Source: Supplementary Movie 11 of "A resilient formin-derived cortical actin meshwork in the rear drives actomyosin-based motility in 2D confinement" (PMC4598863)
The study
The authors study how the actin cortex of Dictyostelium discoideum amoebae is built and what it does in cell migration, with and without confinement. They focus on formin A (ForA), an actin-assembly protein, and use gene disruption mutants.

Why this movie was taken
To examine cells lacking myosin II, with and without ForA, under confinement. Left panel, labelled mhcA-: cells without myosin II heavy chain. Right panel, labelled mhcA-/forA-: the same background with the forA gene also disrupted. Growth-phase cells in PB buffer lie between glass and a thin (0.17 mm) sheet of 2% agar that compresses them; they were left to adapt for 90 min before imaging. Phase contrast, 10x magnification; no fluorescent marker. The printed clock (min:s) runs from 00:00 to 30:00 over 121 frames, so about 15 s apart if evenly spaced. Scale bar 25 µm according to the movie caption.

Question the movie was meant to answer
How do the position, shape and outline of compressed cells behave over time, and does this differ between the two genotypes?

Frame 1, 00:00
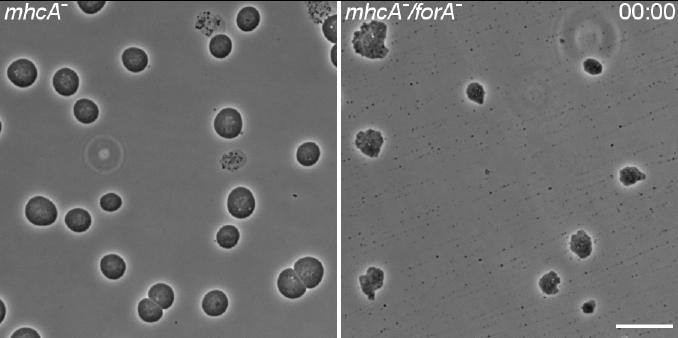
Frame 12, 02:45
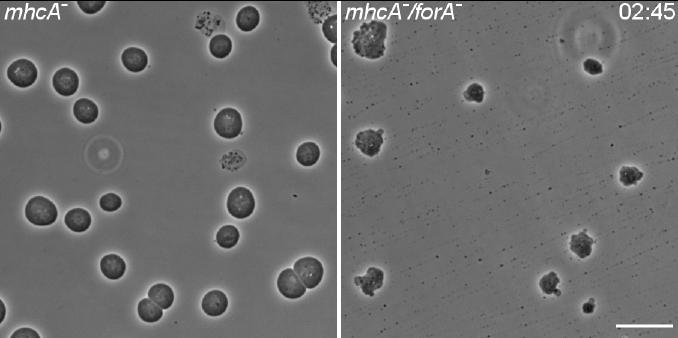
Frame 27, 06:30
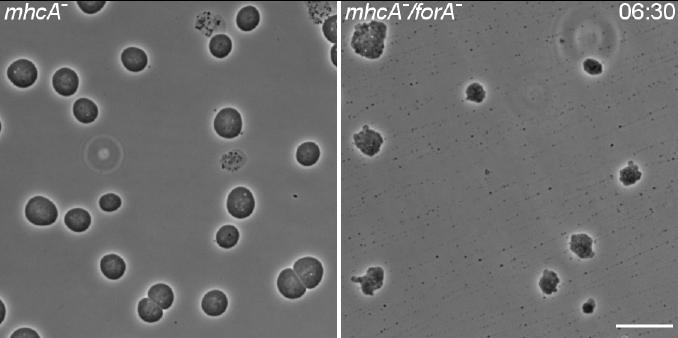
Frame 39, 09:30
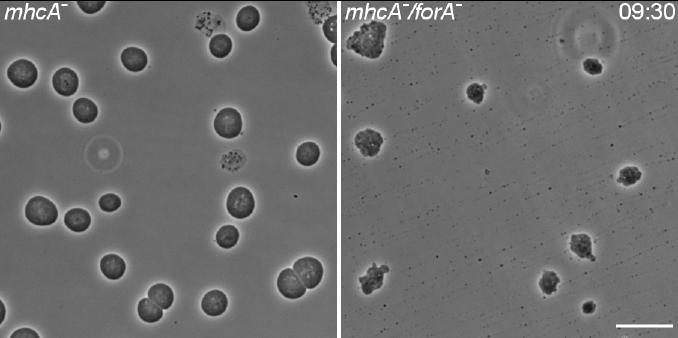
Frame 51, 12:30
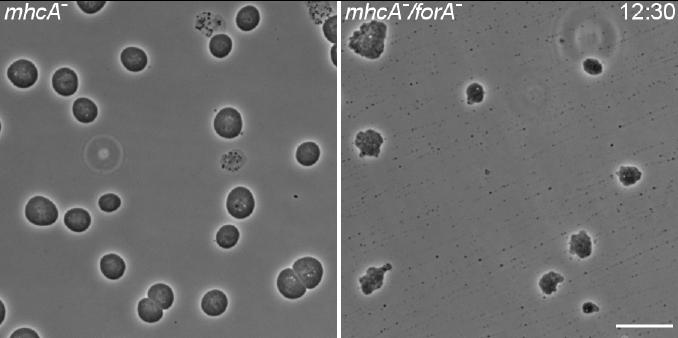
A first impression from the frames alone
Close mhcA- neighbours draw together without visible protrusions, while a nearby free particle drifts another way. Seen: in the close-up the smaller cell shifts up and the large one shifts slightly sideways, so their gap narrows steadily. A free dark particle a few cell diameters away shifts slightly down and away. My summary counted six such pairs narrowing by 1-2 µm, with one distant pair hardly changing. Opposite displacements argue against simple stage drift. Established: solid or liquid bodies that deform a shared soft gel can attract through overlapping elastic and capillary deformation (the inverted Cheerios effect). Inference: two round cells under one agar sheet may be pushed together as the tented gap between them closes. That could also help explain the touching pairs, which I had read as neighbours or daughters. Residual actin spreading toward a neighbour is an alternative.

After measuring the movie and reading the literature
Immobile amoebae under agar creep toward close neighbours
In one movie, amoebae lacking myosin II and pinned under an agar sheet, reported as unable to migrate, closed the gap in all six pairs of near neighbours by about one to two micrometres in half an hour, for a reason that was not tested and may be the agar pushing them together.

What cannot be settled comes first: nothing here separates a push from the agar from a slow crawl by the cells. No fixed cells, beads, inhibitor or gel marker were filmed, and the evidence is one field with four clusters.

The movie was used to show that amoebae without myosin II stop migrating under agar. At the scale of crawling that holds. At a finer scale, cells with a close neighbour creep towards it. I tracked 15 separate cells. All six pairs starting less than 25 px (11 µm) apart closed, their edge gaps falling by 0.95-1.75 µm. Nine of ten cells with a near neighbour moved towards it; one of five lone cells moved towards its nearest cell, and only 4 of 12 more distant pairs closed. Stage drift is under 1 px and cannot change pair distances. Randomly rotating the displacements rarely gives such convergence (p = 2e-5), even with any one cluster omitted (p at most 0.0016), but counting clusters alone gives only four of four. Cell 2 moves away from its partner and lone cell 5 also moves. The reader's free particle darkens and is a poor reference.

Cells both shift and stretch. The outer span shrinks in five of six pairs, so the pairs contract as wholes; yet nine of ten near cells also lengthen along the partner axis, and none of five lone cells does.

My leading inference, at about 45%, is that the sheet does it: each cell props up the agar, and merging two tents relaxes gel or liquid. Beads under a vesicle membrane attract this way (PMC11363220). In its favour are near balance in the middle of triplets and higher rates at the smallest gaps; against it, only three of six pairs speed up and one closes in a step. The main rival, at about 35%, is active spreading or filopodia. Stretching towards partners fits it equally, and Supplementary Fig. 5 shows elongated mhcA- cells under agar, although these express active ForA. All 15 cells widen slightly, so rising compression may contribute.

The other movies cannot test it, and the double mutant has no near pair. The paper does not report it; Fig. 6d appears to show one closing triplet as an example of immobility. What is new is the approach itself, in living cells under a gel. I found no earlier account in ten searches of open papers.

Fixed cells or soft beads under the same agar would decide: continued approach means a passive force.

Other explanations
1. Active approach, about 35%: unresolved filopodia, chemotaxis, or slow actin spreading, perhaps into a gap where the agar is already lifted (a mixed mechanism). For: 9 of 10 near cells stretch along the partner axis; near edges lead far edges in movers; stepped motion; mhcA- cells crawl unconfined; and Supplementary Fig. 5 shows two elongated mhcA- cells under agar with active ForA at the rear cortex, so such cells are not always round and inert under agar, though these express active GFP-ForA. Against: no protrusion visible at 10x; solidity at least 0.94 throughout.
2. Uneven settling or drying of the agar, about 12%: 15 of 15 cells widen by 0.06-0.25 px in radius, so compression may be rising. Against: an affine field explains only 8% of variance.
3. Chance drift in few clusters, about 5%: individual rotation p is small, cluster sign p is 0.06.
4. Halo or segmentation artefact, about 3%: halo overlap could bias near edges, but outer spans shrink in 5 of 6 pairs and four thresholds agree.
5. Stage drift: rejected, since it cannot change pair distances.

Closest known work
PMC11363220 (opened), nearest: spheres between a deflated vesicle membrane and a flat substrate attract although unattached to the membrane; force appears below 4-5 µm and grows on approach; solvent pockets coalesce. Same: objects under a deformable sheet, short-range attraction. Different: beads, fluid lipid membrane. Left as new: neighbour-directed approach of living, non-migrating cells under a gel sheet; the mechanism is not shown to be shared.
PMC8077938 (opened): model of motile cells attracting through contractile deformation of a soft substrate; here myosin II is absent.
PMC3498271 (opened): bacteria on agar arranged by growth and adhesion forces; here no growth is involved.
PMC2873278 and PMC7156592 (opened): Dictyostelium agar-overlay papers; searches for neighbour, attraction and capillary words found nothing (full text not read).
PMC6718406 (not opened, abstract only): Cheerios-type attraction of millimetre drops. The inverted Cheerios paper itself was not returned, so that analogy rests on established knowledge.

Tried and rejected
Duplicate frames: none. Stage drift and affine strain: do not explain it. Threshold choice: no effect on sign. Dependence on a single cluster: none. The dark particle as drift reference: rejected. A distance law: not established. Size dependence: none (Spearman -0.08). Gel strain in the mhcA-/forA- panel: none seen (130 patches, sd 0.03 and 0.06 px), which gives no support to agar flow, but patches near cells were excluded and the specks may lie on glass.

